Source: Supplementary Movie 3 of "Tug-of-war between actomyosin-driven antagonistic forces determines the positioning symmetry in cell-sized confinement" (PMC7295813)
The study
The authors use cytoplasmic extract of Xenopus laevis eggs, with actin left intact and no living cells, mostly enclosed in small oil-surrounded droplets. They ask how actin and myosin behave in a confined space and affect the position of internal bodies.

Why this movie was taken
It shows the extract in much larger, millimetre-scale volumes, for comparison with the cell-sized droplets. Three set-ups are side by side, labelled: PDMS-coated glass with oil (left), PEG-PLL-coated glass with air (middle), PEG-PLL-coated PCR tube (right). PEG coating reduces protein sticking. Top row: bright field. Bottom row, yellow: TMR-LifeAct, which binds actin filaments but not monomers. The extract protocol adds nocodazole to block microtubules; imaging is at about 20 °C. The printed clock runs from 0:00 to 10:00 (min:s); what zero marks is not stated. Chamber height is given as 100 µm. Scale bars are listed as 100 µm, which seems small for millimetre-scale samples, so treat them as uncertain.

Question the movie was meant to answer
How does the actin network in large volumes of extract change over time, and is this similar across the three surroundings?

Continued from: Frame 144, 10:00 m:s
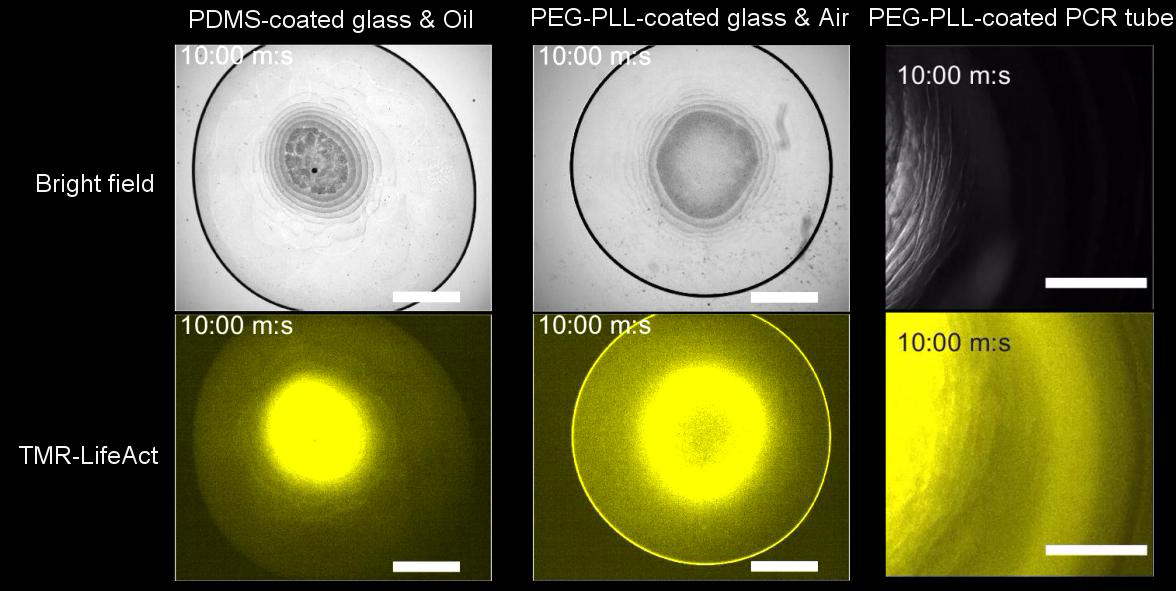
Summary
Frog egg extract assembles actin filaments into a crosslinked gel, which contracts, most likely because myosin II pulls on it; nocodazole makes microtubule forces unlikely. At 0:00 both flat samples already hold a contracted, actin-rich core. By 10:00 the core has lost about three fifths of its width under oil and about two fifths with air, fast at first and then more slowly. The oil core does not slow smoothly: it contracts in pulses, fastest near 0:18, 1:36, 3:12 and 4:54 and almost pausing between the early ones.

Under oil, the fluid left outside probably recycles actin into new networks. After the one already present at 0:00, fronts leave the edge at about 1:05, 2:35, 4:05, 6:00, 7:30 and, unevenly, 9:05–9:45. Each races in, slows against the denser gel and joins the stack. The fronts grow fainter and the interval lengthens from about 70–75 to about 100 seconds. With air, fainter bands, less in step around the rim, form repeatedly, and the core develops a dense rim around a less bright centre. In the tube, the gel separates from the zone beside the wall by about 0:40 and retreats inward as further bands form behind it, its margin finely layered by 8:30.

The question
In all three surroundings the actin network contracts inward for the whole ten minutes and is followed by repeated new networks that make it layered, so the basic behaviour is shared. The intervals are also similar: about 90–100 seconds under oil and in the tube, and roughly 65–95 seconds with air, varying around the rim. The 0:00, 2:06 and 10:00 frames show the layering best. The details differ: the waves are strongest and best coordinated under oil.

The movie answers the question well for time course and similarity, but there is one sample of each, coating and geometry vary together, the tube is seen only near its wall, and saturated LifeAct hides dense regions. The motor's role is inferred here; in the study's small droplets, a high dose of Y27632, which lowers myosin activity, makes contraction and waves slower and fewer, and phalloidin, which blocks depolymerization, stops the waves after a few.

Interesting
First, the oil core speeds up as each early network closes in (1:06–5:54), and the tube gel does the same near 1:40–2:10, yet the layers stack without visibly merging. Each new sheet may crosslink to the older gel and pull it, or the whole extract may contract in bursts. The timing is clear, the cause less so. Cutting between two layers would show whether the outer one drives the inner; slowing filament disassembly should lengthen the interval if turnover sets it.

Second, the air core gains a dense rim and a relatively LifeAct-poor centre (2:06 onward), also seen in bright field. The centre itself brightens throughout, so material probably packs faster from the edge inward; central filament loss is not needed. Confocal sections with labelled total actin and tracer beads could test this.

Third, the oil core shifts by about an eighth of the sample radius between 0:00 and 10:00 while the sample edge stays put, carrying its dark inclusion along. Uneven pull or anchoring to the chamber could do this, as could flow. Confidence is low with one sample; replicates, bead tracking and varied chamber heights would test it.

